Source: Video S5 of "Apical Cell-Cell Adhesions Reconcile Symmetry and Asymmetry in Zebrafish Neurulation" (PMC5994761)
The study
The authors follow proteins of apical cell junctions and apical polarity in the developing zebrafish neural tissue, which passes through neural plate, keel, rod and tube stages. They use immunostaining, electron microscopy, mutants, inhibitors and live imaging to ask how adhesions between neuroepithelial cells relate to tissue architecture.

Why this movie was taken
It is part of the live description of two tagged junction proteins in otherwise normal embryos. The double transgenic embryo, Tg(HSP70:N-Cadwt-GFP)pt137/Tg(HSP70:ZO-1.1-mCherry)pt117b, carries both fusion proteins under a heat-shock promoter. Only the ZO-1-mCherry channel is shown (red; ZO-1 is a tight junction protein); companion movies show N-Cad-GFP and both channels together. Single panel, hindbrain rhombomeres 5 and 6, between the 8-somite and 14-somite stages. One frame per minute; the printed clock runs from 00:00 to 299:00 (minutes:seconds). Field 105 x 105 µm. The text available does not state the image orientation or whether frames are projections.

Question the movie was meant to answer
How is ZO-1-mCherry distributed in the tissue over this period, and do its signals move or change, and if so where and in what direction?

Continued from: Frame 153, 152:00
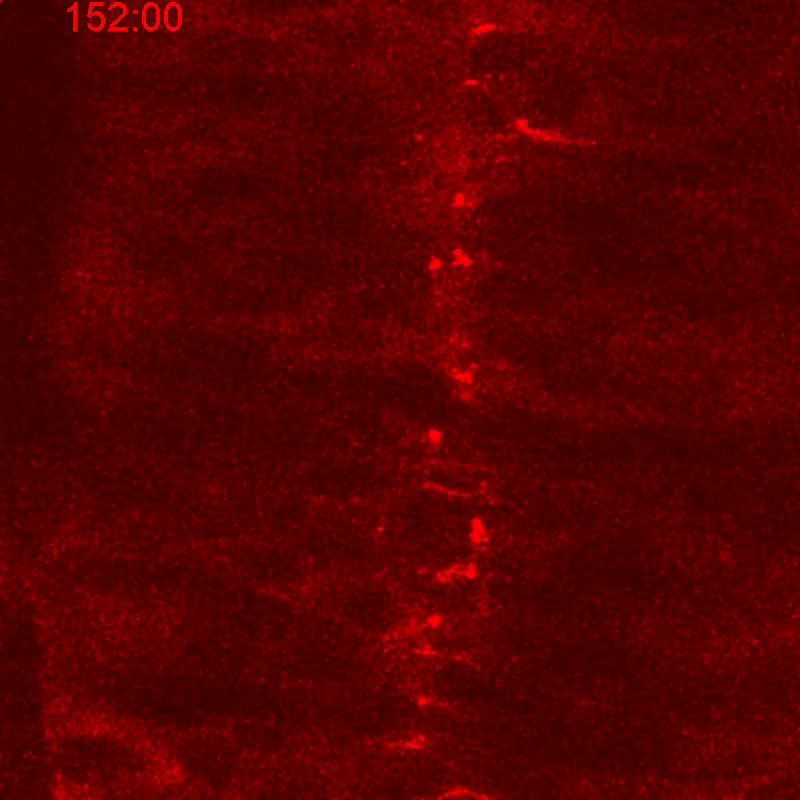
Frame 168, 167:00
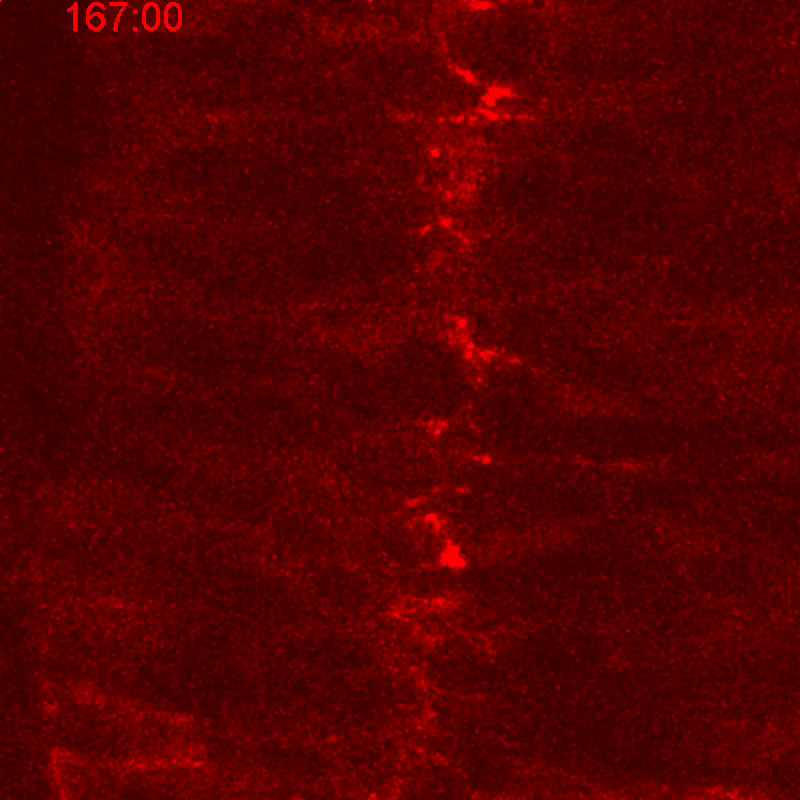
The neuroepithelium is adding ZO-1 to the midline file as cells round up and divide across it. The upper lateral streak gathers at its inner end, which moves about 3–4 µm toward the band as its outer tail shortens, supporting transport or contact contraction. The companion N-Cad movie shows a cell of about 14 µm there dividing at 151:00–153:00, and by 153:00–154:00 a new ZO-1 arc about 10 µm long runs from the streak between the two daughters. Such a fast appearance fits the division interface. In other embryos N-cadherin concentrates in the furrow of midline-crossing divisions and neighbours enter it (PMC7774892), so neighbouring junctions may supply part of this ZO-1. By 162:00–164:00 the arc borders a second rounded cell, about 12 µm across, and N-Cad outlines a third beside the branched focus. ZO-1 persists along both, so junctions are kept during rounding.

Lower down, the cell framed by the L is lost from view by 154:00, and the focus on its midline-facing side then shifts about 5 µm sideways by 160:00 and joins its neighbour. Release of a bulging cell may explain that shift better than transport. The paired foci higher up link by 160:00 but dim by 167:00, and the lowest foci disperse into fine puncta and strands, so the file stays discontinuous. Axial drift is about 2–3 µm above and 1–2 µm lower down, so the tissue deforms only slightly.

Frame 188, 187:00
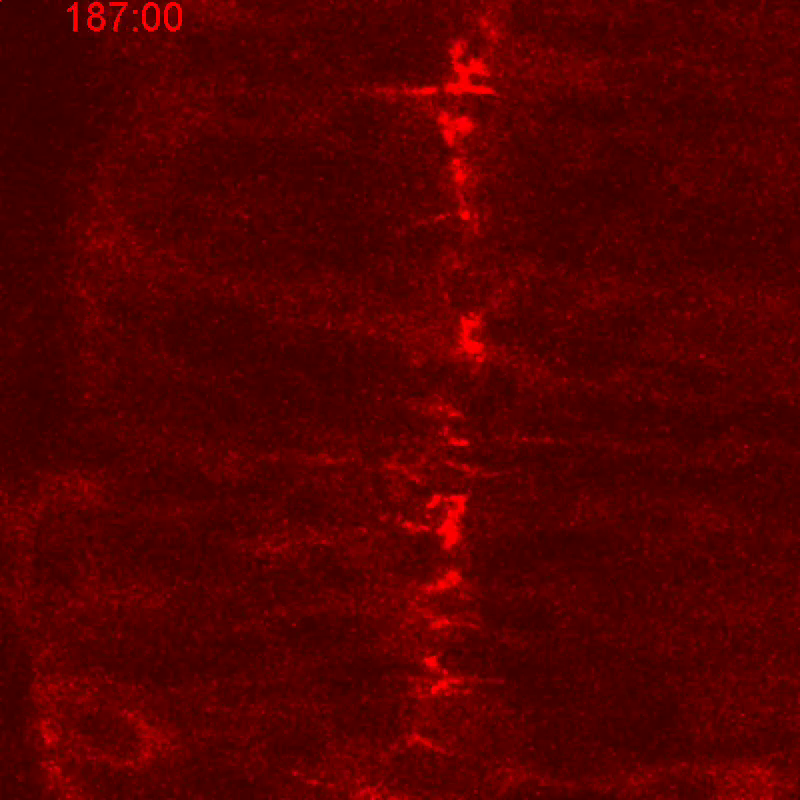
The neuroepithelium is straightening its ZO-1 file and bringing the lagging lower region into it, as several cells at the file divide. The companion N-Cad movie shows two rounded cells dividing across the band at 168:00–170:00, one at the uppermost assembly and one beside the branched focus. At the upper one a bright axial ZO-1 line lies between the daughters by 170:00, a rise too sudden for gradual inward transport.

The branched focus draws in its oblique lateral tail, narrowing from about 10 to 4 µm. The tail follows the border of one new daughter, so its shortening probably reflects that cell narrowing again as well as contact contraction. Nearby, a lateral line connects with the file by about 170:00, persists to 184:00, then fades.

Higher up, scattered puncta join by 174:00 into a chain with an arm detouring about 6 µm off the band. N-Cad shows the arm wedged between two rounded cells, each about 10–11 µm across. It disappears by 184:00 as both become smaller, probably by dividing, and the puncta are then aligned. The detour was therefore a border pushed aside by rounded cells. In the lower tissue, fine puncta and strands gather by 187:00 into separate foci at nearly one lateral position, while the paired assembly above curls into a hook and then lies along the band. Gaps remain, so the apical midline is straighter but not continuous.

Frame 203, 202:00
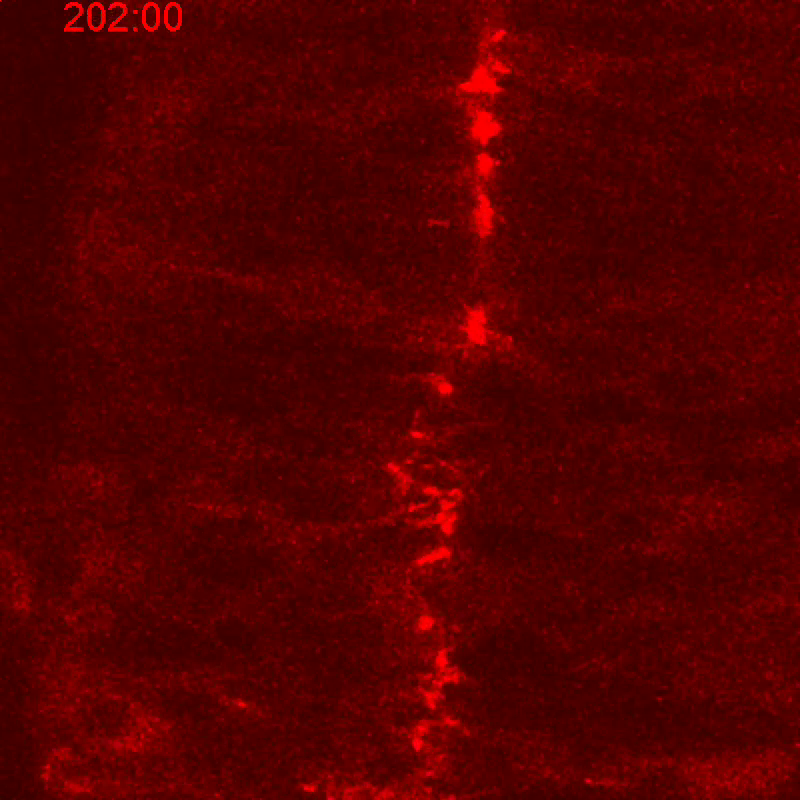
The neuroepithelium is maturing its apical midline unevenly: the upper ZO-1 file tightens into compact, nearly collinear foci, the middle stays ragged, and divisions remodel the lower part. The uppermost lateral streak shortens gradually from about 18 to 10 µm, while its inner end holds at the file and the assembly there thickens. That favours inward transport or contact contraction, although outer disassembly remains possible. Just below, weak puncta merge into bright foci by 197:00–202:00 as the upper file moves about 3 µm sideways into line with the former hook, itself now compact. A lateral scrap stays about 6 µm off the file, so clearance is incomplete.

Midway down, a diffuse arc condenses into one focus by 194:00, but puncta below it still detour 6–7 µm. Beneath them, the companion N-Cad movie shows another cell rounding to about 12 µm by 202:00, with ZO-1 kept at its midline-facing edge.

At the lowest level, N-Cad shows one cell dividing at 188:00–189:00 and a second, about 12 µm across, rounding from 190:00 and dividing across the band at 196:00–197:00. ZO-1 caps the second cell until it divides, then within about a minute forms foci along the boundary between its daughters. These join the loose chain now running along the midline, so divisions place some ZO-1 there directly.

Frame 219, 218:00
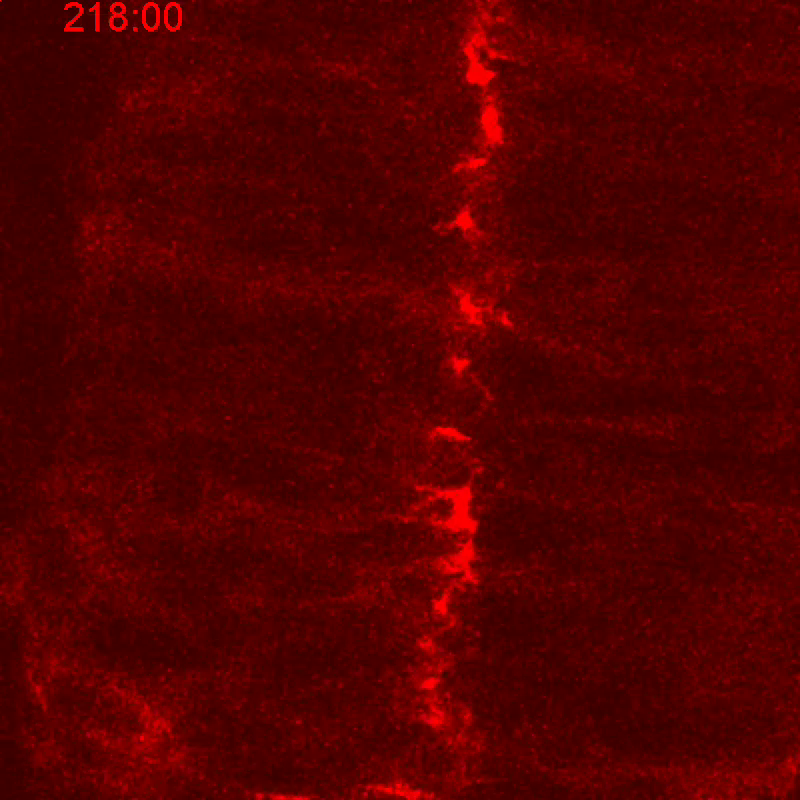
The neuroepithelium is consolidating the ragged middle of its apical midline, while cells rounding beside the file bend it higher up. Midway down, scattered puncta fuse by 205:00–210:00 into a thick ZO-1 assembly that extends along the midline and reaches a second patch by 218:00. Just below that, the companion N-Cad movie shows a rounded cell dividing across the band at 203:00–204:00, and by 205:00–206:00 an axial ZO-1 line fills the boundary between its daughters. Division interfaces therefore help to close gaps. The outer detour fades by about 215:00, as two foci above move roughly 2–4 µm sideways into line. Short prongs still mark lateral contacts on one side.

Thin ZO-1 arcs pass from one side of the file to the other: around 207:00 one lies on the detour side between two foci, but by 215:00–218:00 another bows out opposite. N-Cad shows that this bow is the midline-facing border of a cell 12–13 µm across, rounded at 214:00–217:00; a smaller profile of about 8 µm lies below it.

Higher up, the remaining lateral scrap meets the file mainly because the file shifts 2–3 µm toward it, so that is not inward ZO-1 transport. Another cell of 12–13 µm rounds against the upper file from about 212:00 and begins to divide at 218:00, with thick ZO-1 along its apical border. The straight upper file was not yet a rigid, finished apical surface.

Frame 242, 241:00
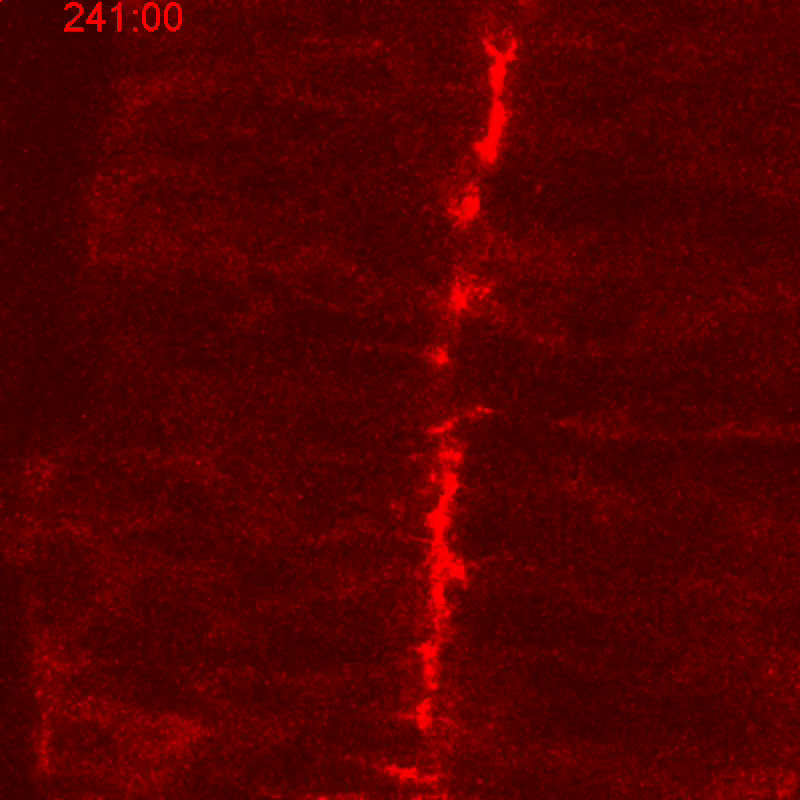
The neuroepithelium is fusing its middle and lower ZO-1 patches into a nearly continuous apical midline. The prongs on the thick middle assembly close into a small loop by 222:00–226:00, then collapse into a solid bar by 230:00. Probably they outlined a narrow apical cell end or paired lateral contacts that closed up. The bar joins the patches below by 237:00, making a file about 35–38 µm long with only thin spots by 241:00. Higher up, two foci lose their prongs and merge into a straight rod of about 15 µm, after a cell that had rounded against them divides at 218:00–220:00 with both daughters on the same flank.

A thin lateral line, reaching about 10–12 µm from a bushy patch, appears by about 221:00 and lasts to 233:00. The companion N-Cad movie shows that it runs under a cell 11–12 µm across that rounds up beside the file and divides at about 227:00–229:00. Its daughters also stay on one flank, and the outer tip of the line meets the boundary between them. The line fades to a stub by 235:00 as these cells lose their rounded shape, so it may be a junction of the dividing cell being remodelled rather than ZO-1 travelling inward.

Between the two stretches, foci stay separate and weak, and by 241:00 an oblique streak reappears off the file. The lower file shifts 2–3 µm sideways and the upper slightly the other way, so the midline tilts as the tissue deforms. No lumen is evident.

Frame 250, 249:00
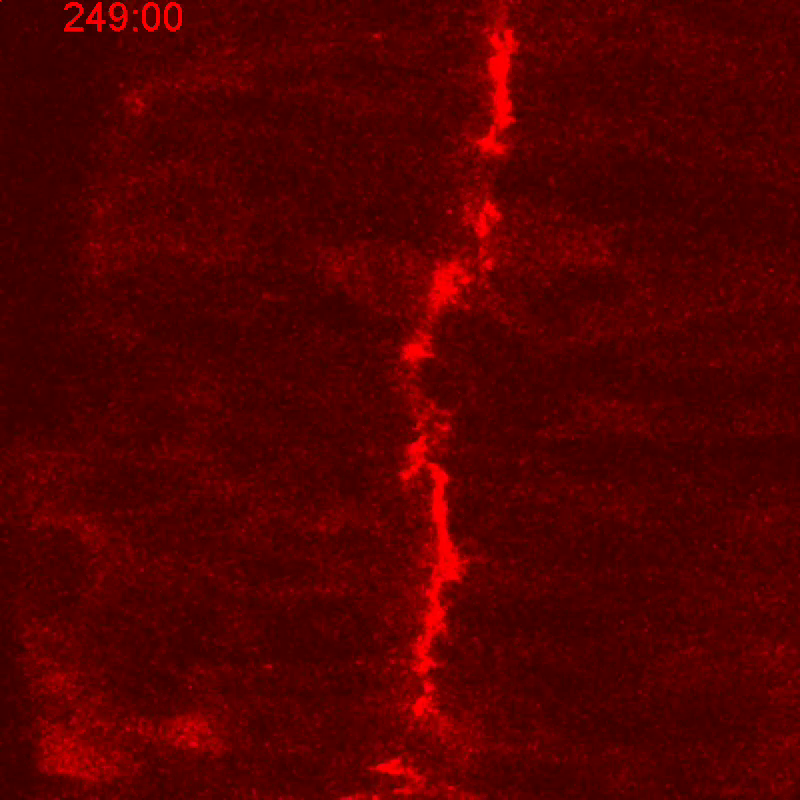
The neuroepithelium is closing the weak gap between its upper and lower apical stretches, but the new link bends instead of running straight. The two separate foci there shift about 2–3 µm to one side, and the upper one thickens. By 245:00–249:00, faint ZO-1 joins them to the lower file in a smooth arc. The companion N-Cad movie shows cells pressing on both sides of it: at 244:00–247:00 a cell about 12 µm across is rounded on the outer side of the lower link, and a much smaller profile, about 5–6 µm across, fills the hollow of the bend. ZO-1 runs along the border between them. A further cell, about 10 µm across, rounds beside the thickening upper focus by 249:00. The bend is therefore probably a junction shaped by neighbouring cell bodies, at least one of which has the rounded form expected before division; no division is seen here.

The oblique streak is drawn in or dismantled by about 244:00, leaving branched puncta beside the lower file, whose upper end now looks offset. Above the arc, another focus opens into a loop by 244:00, then recompacts by 248:00 about 2 µm to the other side. These opposite shifts argue against whole-tissue drift and suggest local cell-shape forces, while the established upper and lower rods stay put over these few minutes.

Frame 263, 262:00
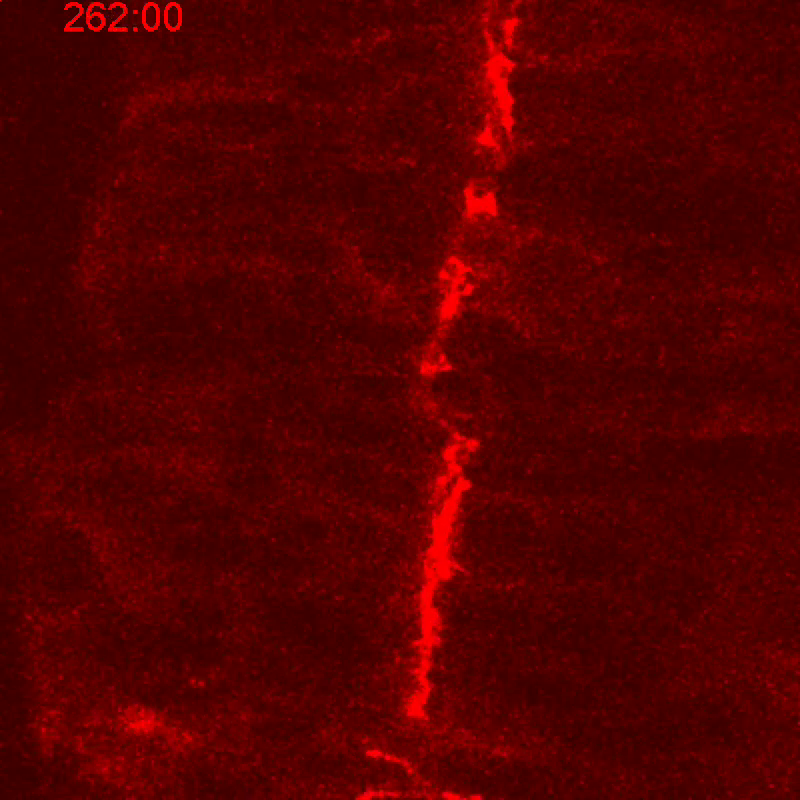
The neuroepithelium is finishing the lower part of its apical midline, while parts of the upper file open from solid bars into paired strands and small loops. From about 256:00 the puncta beside the lower file join its upper end as a narrow ladder, leaving one nearly unbroken ZO-1 file about 37 µm long. Similar small holes and prongs appear in the foci above and, from 258:00, at both ends of the uppermost rod. These could be junctional rings around small apical cell ends, or facing left and right junctions starting to separate. No lumen is resolved, and sharper focus may help reveal the gaps.

The bent link is sharpest around 253:00, then partly relaxes, moving about 2–3 µm back toward the line. A short prong enters the dark hollow of the bend from 256:00. The companion N-Cad movie shows that it follows the lower border of a small profile, about 5–6 µm across, which persists to 262:00 without splitting, so it is better read as a cell border joining the file than as a cleavage furrow. The file just above pulls apart, leaving a gap of about 6 µm next to rounded cells. The upper rod is now splitting lengthwise, so even a long, bright ZO-1 bar is not yet a fixed structure.

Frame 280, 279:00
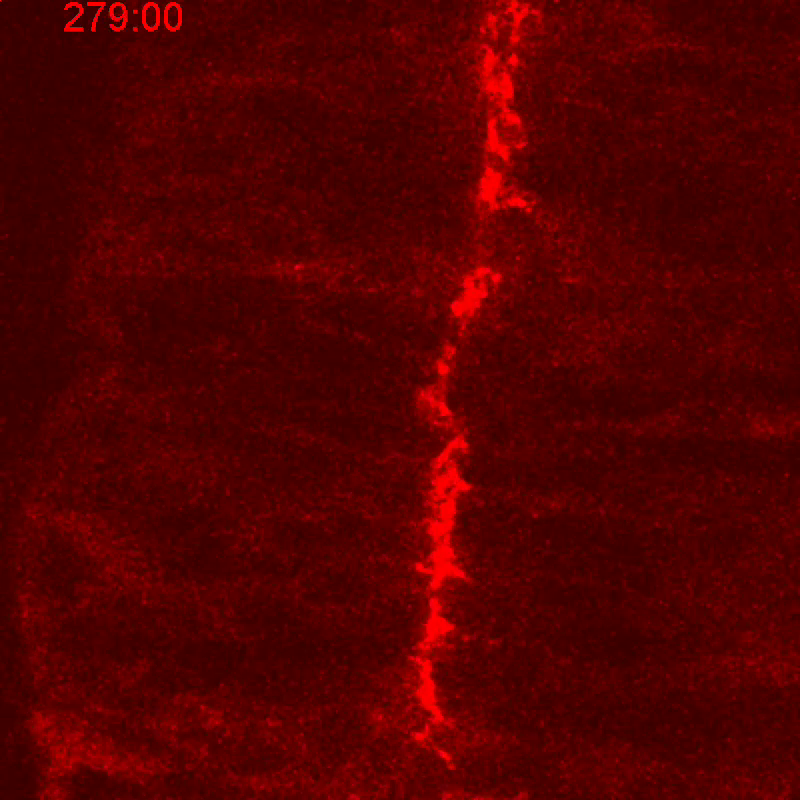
The neuroepithelium is closing two breaks in its apical midline while the file becomes looser and more mesh-like. The faint link condenses by 273:00–279:00 into a row of ZO-1 puncta joining the middle assembly to the lower file, detouring only about 3 µm. The companion N-Cad movie shows that this happens beside a cell which rounds up to about 12 µm at 274:00–278:00 and touches the link, so a rounded neighbour does not prevent the junctions from joining.

Above, the separate focus lengthens to meet the uppermost rod, but a gap of about 7 µm remains below it, and a new lateral prong of about 5 µm appears from 276:00. The upper stretch opens into loops up to 4–5 µm wide, probably junctional rings around apical cell ends; a lumen is not resolved. The lower file grows short spikes on both flanks, probably where lateral contacts meet the apical surface.

At its lower end, an oblique strand swings from a flat position at 262:00–266:00 onto a steep line that nearly meets the file by 276:00–279:00, with little change in length. N-Cad shows why: a cell rounds up beneath it from about 268:00, and the strand stays on that cell's midline-facing border. The junction is carried by the cell's change of shape, rather than disassembled.

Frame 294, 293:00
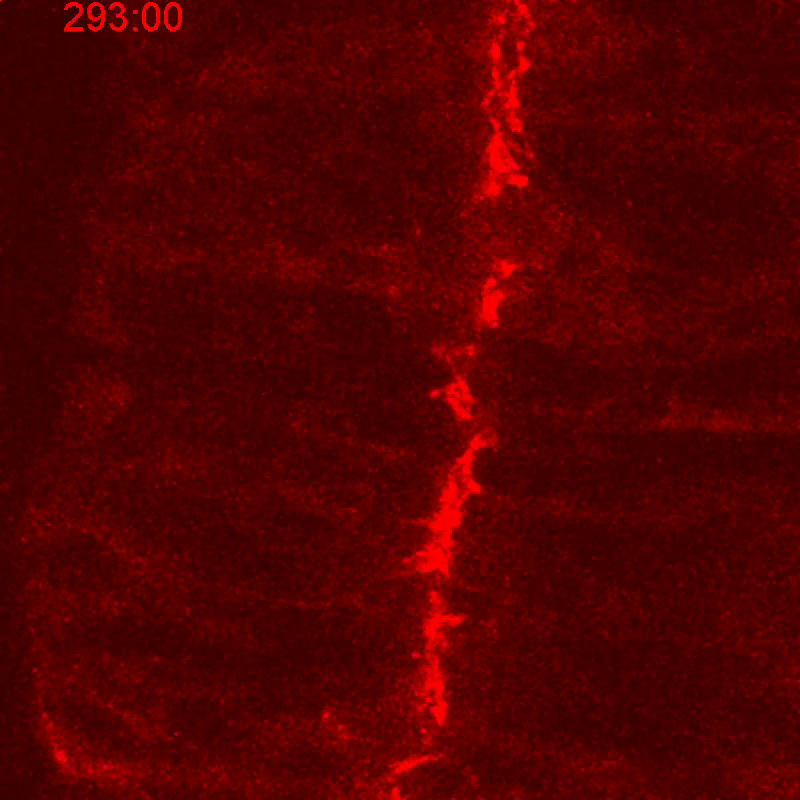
The neuroepithelium is opening its upper apical midline into two facing rows while the middle gives up its recent joins. The loops in the upper stretch lengthen after about 288:00 into paired ZO-1 strands roughly 3–4 µm apart over about 15 µm. In the nascent spinal cord, left and right cells build separate apical rings on either side of the midline (PMC7774892), so these rows may be such rings, perhaps before lumen opening, though sharper focus could reveal the pair and no lumen is resolved.

The middle link thins and breaks back into separate foci by 288:00–291:00, so its closure was temporary. The companion N-Cad movie shows the rounded cell beside it dividing at 279:00–281:00, with both daughters on one flank and one against the link; they lose their rounded shape by about 288:00, so their change of shape may have strained the join. The foci there and the top of the lower file shift 2–3 µm sideways while its bottom holds, tilting the midline. Beside the persistent gap above, a faint, hazy profile appears from about 284:00, and N-Cad outlines it as a rounded cell about 12 µm across by 292:00–293:00.

A thin lateral line, visible from 284:00 to 288:00, shortens to a stub, through contraction or disassembly. At the lower end, an arc replaces the tail by 281:00. N-Cad shows the cell under the tail dividing at 279:00–281:00, and the arc caps one of its daughters, so the junction is repositioned by division.

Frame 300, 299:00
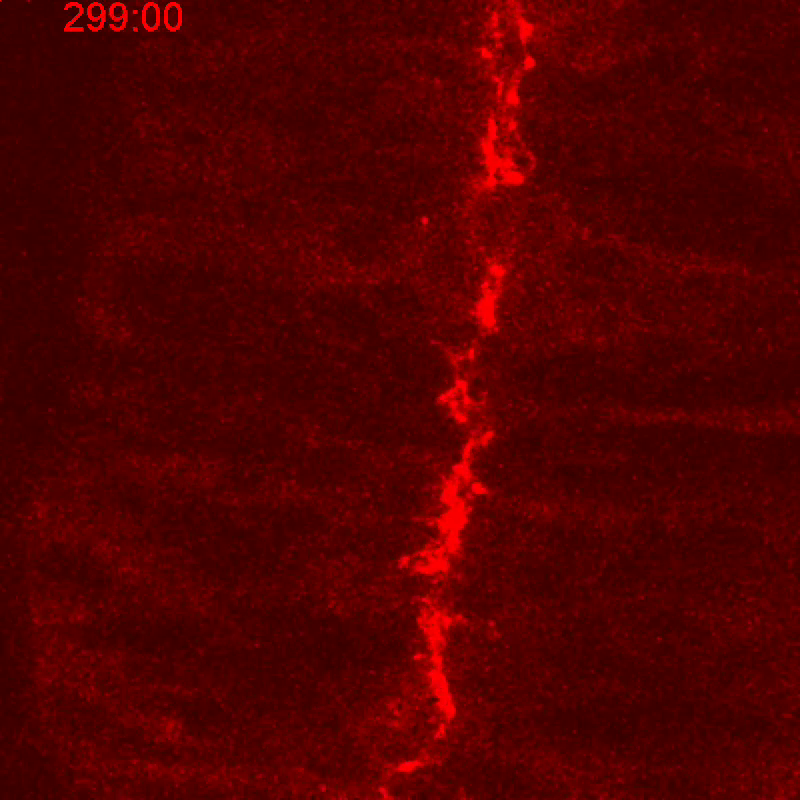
The neuroepithelium ends the movie with a nearly straight but still segmented apical midline, whose two ends behave differently. In the upper stretch, the paired ZO-1 strands persist at roughly 4–5 µm apart, and a ring about 3 µm wide is clear at the lower end by 299:00. This favours junctional belts around small apical cell ends, or left and right rows separating, although no lumen is resolved. At the lowest level, the file's tip extends until it nearly meets the arc from about 297:00, probably as new contacts join the two.

The rounded profile in the upper gap sharpens around 295:00–297:00 and interrupts the file; the companion N-Cad movie also outlines it as a rounded cell. By 297:00–299:00 it looks faintly two-lobed, which may be the start of a division, but neither signal is strong enough to show two daughters. A small focus remains about 9 µm to one side of this gap. The middle foci stay separate, and a break of about 3 µm persists in the lower file.

Over the whole movie, scattered ZO-1 patches became concentrated at the midline, some by opposed inward movement, some by sudden appearance between the daughters of cells dividing there, and others by local assembly and loss.

